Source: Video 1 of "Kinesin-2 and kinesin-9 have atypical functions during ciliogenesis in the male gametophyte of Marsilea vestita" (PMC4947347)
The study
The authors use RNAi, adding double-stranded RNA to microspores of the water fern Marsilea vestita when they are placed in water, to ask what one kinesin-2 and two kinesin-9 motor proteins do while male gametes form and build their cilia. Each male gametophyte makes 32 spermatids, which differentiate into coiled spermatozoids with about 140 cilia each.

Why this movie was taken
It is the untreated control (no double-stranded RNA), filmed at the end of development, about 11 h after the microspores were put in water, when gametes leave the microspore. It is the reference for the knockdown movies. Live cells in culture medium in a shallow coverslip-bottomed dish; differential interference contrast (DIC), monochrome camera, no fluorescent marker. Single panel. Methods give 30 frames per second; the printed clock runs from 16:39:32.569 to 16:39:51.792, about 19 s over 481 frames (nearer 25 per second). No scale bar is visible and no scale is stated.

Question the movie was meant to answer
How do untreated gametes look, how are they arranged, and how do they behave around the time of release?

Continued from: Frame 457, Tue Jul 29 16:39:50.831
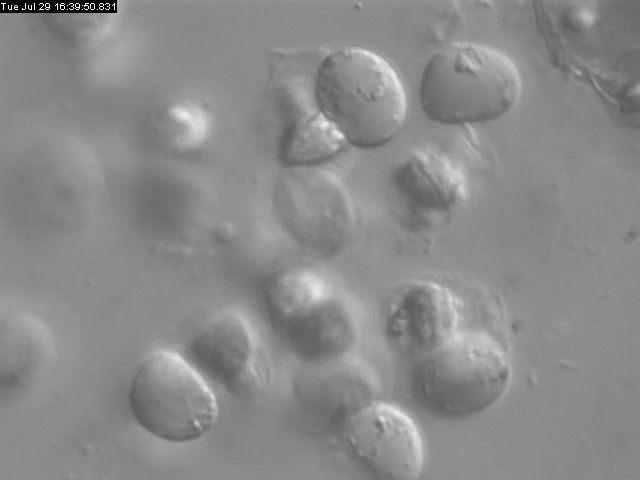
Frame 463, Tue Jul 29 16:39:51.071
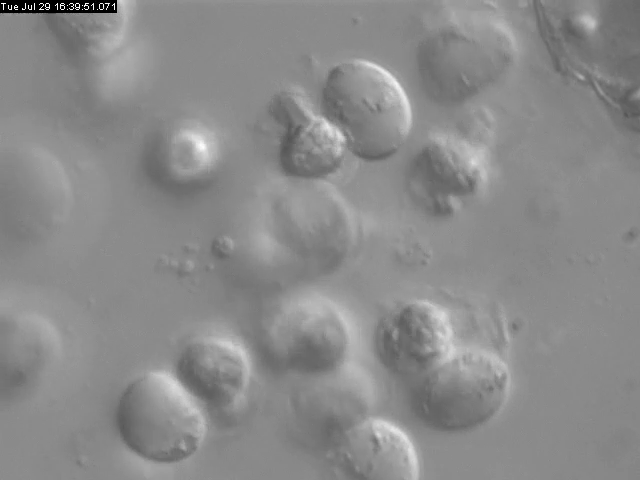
A fourth spermatozoid swims away. The inner gamete that slid from the cluster's centre heads steadily outward past the departing ovals on the release side, covering ground much faster than its neighbours, and is lost by about 0.16 s. Its sustained travel fits ciliary propulsion, as in the first release, although it is too blurred to show its coil. The body at the crossing, until now held, spreads into a blur over the gamete next to it, with a curved band sweeping round one side. It is probably changing depth, perhaps breaking loose too.

Other gametes turn without departing. The wedge-shaped one rounds up against its oval, and its crossbarred knob becomes a short column projecting from the body, as expected of a narrow run of gyres. The angular film around it drops from view as the column swings. Above the long boundary's outer end, gamete and oval part further as the oval drifts outward and blurs; the patch of granules stays behind, probably spilled from the gamete's vesicle.

The elongated gamete on the first-release side becomes round and knobbly while touching its oval again, so its elongation was a change of view rather than separation. The gamete freed by the upper oval turns from a curl to a ring, still spinning rather than swimming outward.

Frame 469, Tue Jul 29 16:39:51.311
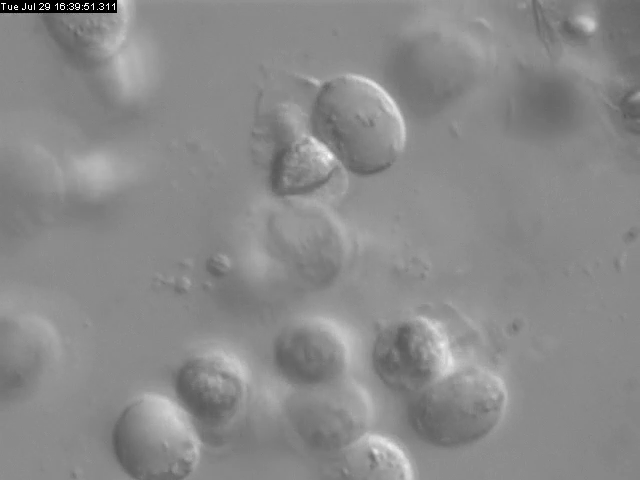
Two more spermatozoids switch from spinning in place to swimming. The knobbly gamete above the long boundary's outer end turns in place for about 0.04 s, then travels steadily toward the spore wall as it leaves focus. The gamete freed by the upper oval hardly moves at first, then accelerates outward and covers most of its path in the last 0.08 s. Nearby cells and granules drift together in another direction, so flow cannot explain either exit. Ciliary propulsion probably does, with a last attachment giving way first, though no rupture is visible. Both gametes leave behind smooth ovals, consistent with shed cytoplasm. The body at the crossing has also gone from its place, exposing the gamete beneath, and a faint blur appears on that gamete's other side. It has probably left through another depth, but its path is not clear.

The wedge-shaped gamete stays pressed to its oval. Its body flattens against a sharp edge with a clear, rounded bulge beyond it, probably its own vesicle, as on a free control spermatozoid in a companion recording. The fine threads beside its column are visible again. They fit cilia flaring from the narrow end, though loosened envelope is possible. The remaining gametes keep turning beside their ovals, so release is still staggered.

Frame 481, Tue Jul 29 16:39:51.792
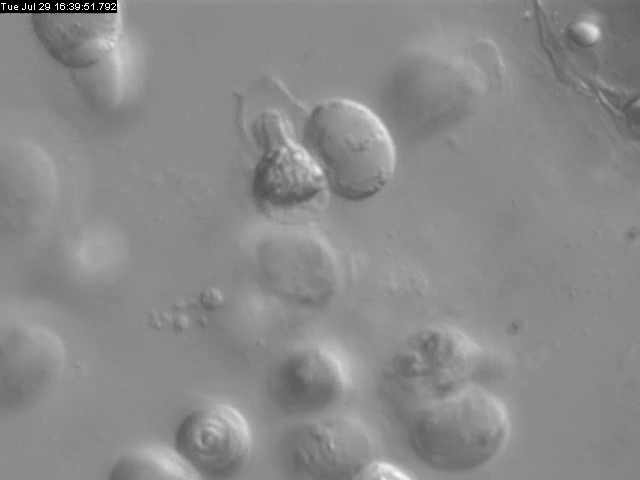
The untreated gametes are still leaving one by one as the movie ends. The spermatozoid heading toward the spore wall keeps going and disappears within about 0.16 s, which supports sustained ciliary propulsion. On the side of the first release, the gamete freed by the upper oval runs onto a smooth oval at the edge of the view and is lost within about 0.08 s. A blurred body then emerges from beside the same oval and moves off in another direction, faster than nearby granules drift. It may be that gamete turning back, or another one passing behind the oval; defocus leaves this open.

The knobbly gamete beside the lower smooth oval turns into nested, spiral-like gyres and keeps this near end-on view for about 0.24 s. This is one of the clearest views of its coil, and fits spinning about its own axis with that axis pointing along the line of sight.

The wedge-shaped gamete swings its barred column sideways and back while staying pressed to its oval. The column moves with the body, supporting a narrow run of gyres. The flanking threads move with it and resemble the cilia of a free control spermatozoid in a companion recording, though an opened envelope remains possible. Control gametes are thus coiled and spinning before release, but freed asynchronously.

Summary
Each spermatid builds a coiled cell with many cilia, and known from other work is that these cilia drive swimming. Here, spermatozoids are already differentiated and clustered in four blocks outside the probable spore wall at 16:39:32.6. They spin in place, probably driven by their cilia, while surrounding walls or matrix hold them. Their views repeat about every 0.40 s at first, 0.36 s from 35 to 38 s, 0.32 s around 40 s and, in several gametes, 0.28 s by 45 s, so the spin quickens before release. At 46.3 s one smooth oval shoots out within 0.08 s, and the first spermatozoid follows, swimming out of view by about 47.7 s. The cluster then drifts, rotates and loosens, partly through fluid flow, and more ovals part from their gametes, one from about 47.5 s and another from 49.2 s. Further spermatozoids leave at about 49.4 to 49.6 s, 50.1 to 50.3 s, 50.6 to 51.0 s and, two together, from 51.1 s, several leaving smooth ovals behind. Sustained movement against local drift supports ciliary propulsion, following or combined with failure of a last attachment. At 51.8 s some gametes still turn beside ovals.

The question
The movie answers this largely. Untreated gametes are compact and coiled, with a broad, knobbly body and a narrow, barred column (51.792), as in a free-swimming control spermatozoid in a companion recording; nested gyres are also clearest at 51.792. They begin packed in four blocks (32.569), many rim gametes beside smooth ovals (44.383), then disperse (50.030, 51.792). They spin regularly before release and swim off asynchronously; the spinning and exits are evident only across successive frames. Depth and focus changes prevent counting all 32 gametes, and several exits are too blurred to show a coil. A few fine threads are probably cilia, but no beat is resolved, so cilia number, length and waveform remain unknown. With no scale, absolute speeds cannot be given, and one gametophyte cannot show normal variation.

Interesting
1. Smooth, granule-bearing ovals stay passive as spermatozoids leave, moving only when ejected, pushed or carried by flow. They may be shed cytoplasm with plastids, but they are seen mainly at the rim, so sterile jacket cells remain possible. Confidence: high that they are passive, low on identity. Test: stain DNA, plastids and membranes, count ovals per gametophyte, and trace each to its spermatid.

2. Gametes spin for seconds, with the repeat shortening from about 0.40 to 0.28 s, before abruptly swimming away. Release may therefore be limited by a wall or matrix rather than by the start of motility, with softening of that matrix or stronger beating behind the quickening. Confidence: high for the repeat, moderate that one repeat is one turn, low on its cause. Test: image membrane and matrix labels at higher frame rate, and compare spin and escape after blocking motility or gently digesting the matrix.

3. A narrow barred column projects from a knobbly body in several gametes (48.628, 49.469, 51.792) and keeps its direction while the body turns. It probably is tightly wound gyres at one end of the coil, giving the cell polarity before release. The clear rounded outline at the broad end is probably the cell's own vesicle, and one gamete leaves granules behind as that outline is lost (50.831). Confidence: high for the column, moderate for the vesicle. Test: label tubulin, centrin, DNA and membrane, then use three-dimensional or electron microscopy.

